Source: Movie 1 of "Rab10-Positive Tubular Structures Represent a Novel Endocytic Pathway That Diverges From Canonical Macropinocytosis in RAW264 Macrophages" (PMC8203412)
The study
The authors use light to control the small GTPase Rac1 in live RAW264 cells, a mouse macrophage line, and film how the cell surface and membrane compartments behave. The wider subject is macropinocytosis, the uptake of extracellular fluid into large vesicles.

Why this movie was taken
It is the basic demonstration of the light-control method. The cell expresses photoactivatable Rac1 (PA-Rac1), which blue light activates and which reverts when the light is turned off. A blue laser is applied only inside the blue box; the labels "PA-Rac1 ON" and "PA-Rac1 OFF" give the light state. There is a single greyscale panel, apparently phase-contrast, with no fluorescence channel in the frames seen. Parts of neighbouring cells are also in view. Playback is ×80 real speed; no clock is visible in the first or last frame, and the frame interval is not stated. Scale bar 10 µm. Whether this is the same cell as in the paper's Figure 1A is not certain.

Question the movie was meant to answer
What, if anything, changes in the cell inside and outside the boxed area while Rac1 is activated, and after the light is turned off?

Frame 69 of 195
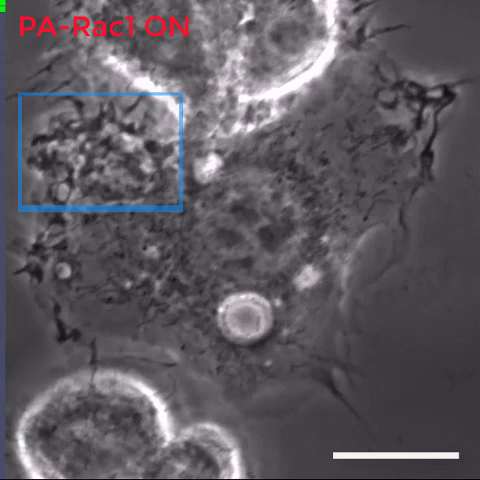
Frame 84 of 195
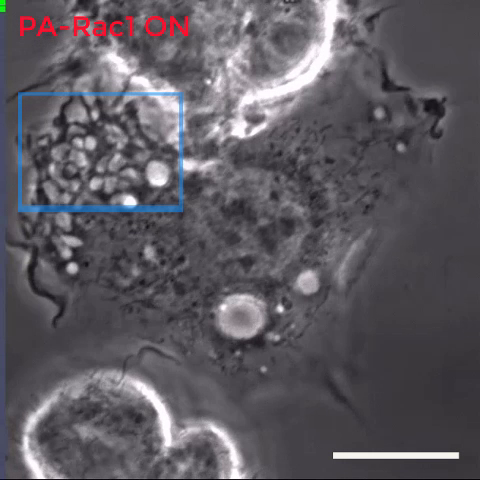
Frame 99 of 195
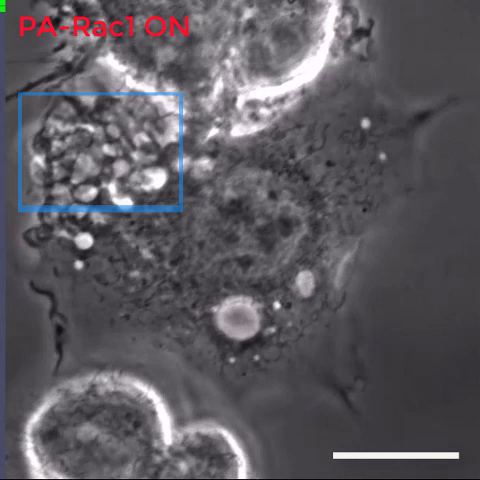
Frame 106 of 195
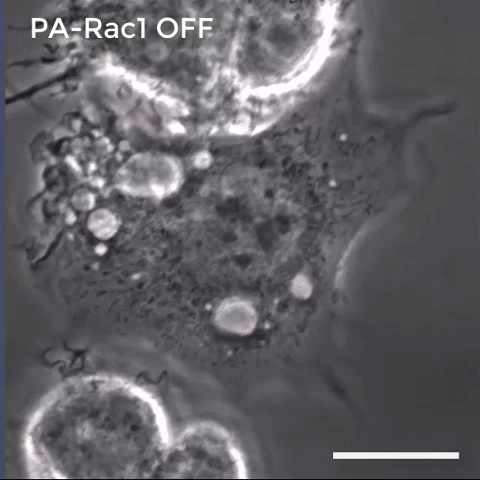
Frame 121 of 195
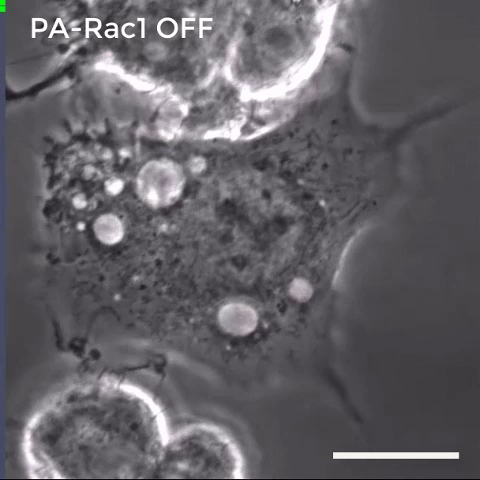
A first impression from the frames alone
The brightest, roundest compartments lie at the edge of the lit zone. Seen: while the light is on, the crowded compartments in the middle of the box are grey and angular. The most strongly phase-bright bodies sit at the inner border, at the lower border and just below it, and include the rounded sphere outside the box. Known from earlier PA-Rac1 work: a fall in Rac1 activity favours cup closure. Inference: the spatial drop in active Rac1 at the box edge may do what switching off does in time, so sealing could occur there during illumination. Greater cell thickness or preferential fusion near the cell body could give the same pattern.

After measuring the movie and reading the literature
Brightest compartments lie on the nucleus-facing side
In one macrophage with Rac1 switched on by light in one corner, the few brightest fluid-filled compartments lie toward the inner and lower sides of the lit box, but these are also the sides facing the nucleus, and nobody measured whether the compartments were sealed.

The idea to be tested is that cups seal at the edge of the light, where active Rac1 falls. The needed tests (a dye that cannot enter sealed compartments, a Rac1 sensor, a box moved within one cell) cannot be run here. This is one cell and one box, and no other movie opened has a box.

What is seen is partly as described. Two near-saturated bodies sit close to the inner and lower borders and join by frames 99-103, and another rounds up just below the box. Six of 10 bright tracks inside the box, or 5 of 9 if a double-counted one is merged, lie within 25 px of these borders, where 28% of outlines lie. Outlines over 210 are 18 of 107 within 30 px and 2 of 207 beyond. That favours the reader's description of place.

It does not show that the border is the cause. Those borders also face the nucleus. Brightness rises toward the nucleus (rho -0.57), and distance to the nearest border of any side goes the wrong way (+0.18); the outer and upper borders have no very bright outlines. Fictitious borders 10-20 px farther in fit slightly better than the drawn one, and among four nucleus-distance bands that contain both groups only one shows brighter outlines near the border. That one band does go against my reading. So do frame 76, where the nucleus correlation is nearly absent, and the bright macropinosome near the cell edge in Figure 6.

I think position relative to the cell body is the likelier account, at about 65%, because Figure 3 shows dye-excluding bright macropinosomes inward of open pockets with no box drawn. Brightness is not a measure of sealing: in Figure 1A three bright bodies inside a lit box coincide with Rab10 rings, by my alignment, and the paper treats such pockets as unclosed. In this movie a large vacuole is present after OFF where the joined bodies were; the link across the jump at frame 106 is inferred.

Known work ties closure to Rac1 falling in time, including when the lit circle is moved within a cell. I found no report of closure along the border, but the 2013 original could not be read. The place of the bright bodies is partly confirmed; whether the light border causes it, or whether they are sealed, cannot be told.

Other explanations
1. Rac1 falls at the border and cups seal there during light. About 10%. For: the near-border excess above; a large vacuole where the joined bodies were is seen after OFF; earlier work ties closure to Rac1 shut-off. Against: no excess at other border stretches, no better fit to the true line than to shifted ones, brightening about 15 um away, and ruffling outside the box. Needed and missing: impermeant dye, Rac1 sensor, moved box.

2. The bright bodies during light are open pockets. About 15%, compatible with the best explanation. For: in Figure 1A at ON 6 min, 3 large bright bodies coincide by my panel alignment with Rab10 rings, and the paper calls Rab10-positive pockets unclosed; Supplementary Figure S1A has a phase-bright body with a Rab10 ring. Against: the vacuole persists. Its identity across the jump at frame 106 is inferred from position and size (area 1196 at x 138, y 181, then 1772 at x 151, y 178); for the sphere below the box it is uncertain (212 at x 85, then 685 at x 103).

3. Display or optical artefact as the main account. About 10%. Background in the box early on is nearly flat (column medians 77-90), but two bodies are near saturation, one is partly covered by the line and one bright track touches the neighbour's halo.

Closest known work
Nearest opened: PMC4179697 (passages), Egami and colleagues' review reproducing Fujii et al. 2013. Same: RAW264 cells, local PA-Rac1 light; cups accumulate under continued light, and when the lit circle is moved within one cell macropinosomes form in the area left dark. Differs: Rac1 falls in time, with no border claim in the passages read. Left as new if true: sealing along the border while light is on, which this movie does not show.
PMC8203412 (source, opened): see above.
PMC3737501 (Fujii 2013): tried, not available; border closure there is not excluded.
PMC8042924 (opened, passages): PA-Rac1 switch-off gives buckling and closure in RPE1 cells; no border analysis in those passages.
PMC6240110 (opened, passages): patterned light and Rac1 gradients with a different tool; no macropinosomes in those passages.
PMC8355319 (search opening only): lattice light-sheet imaging of macropinosome sealing.

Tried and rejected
A global brightness threshold, replaced by local segmentation. Automatic brightness against cell-edge distance in Movie 9: the detector picked up granules, neighbours and the scale bar, so its rho of -0.31, which is opposite to what was wanted or not usable either way, is discarded; note that its sign means brighter toward the cell edge. Movies 2 and 15 have no phase panel and no box. Following compartments across the OFF transition to score fate by position: not reliable because of the jump at frame 106. Searches for border-localised closure and Rac1 deactivation showed no such report in titles or openings. My first draft called the reader's idea not supported; matched-distance counts show a near-border excess, so the verdict is now cannot tell.

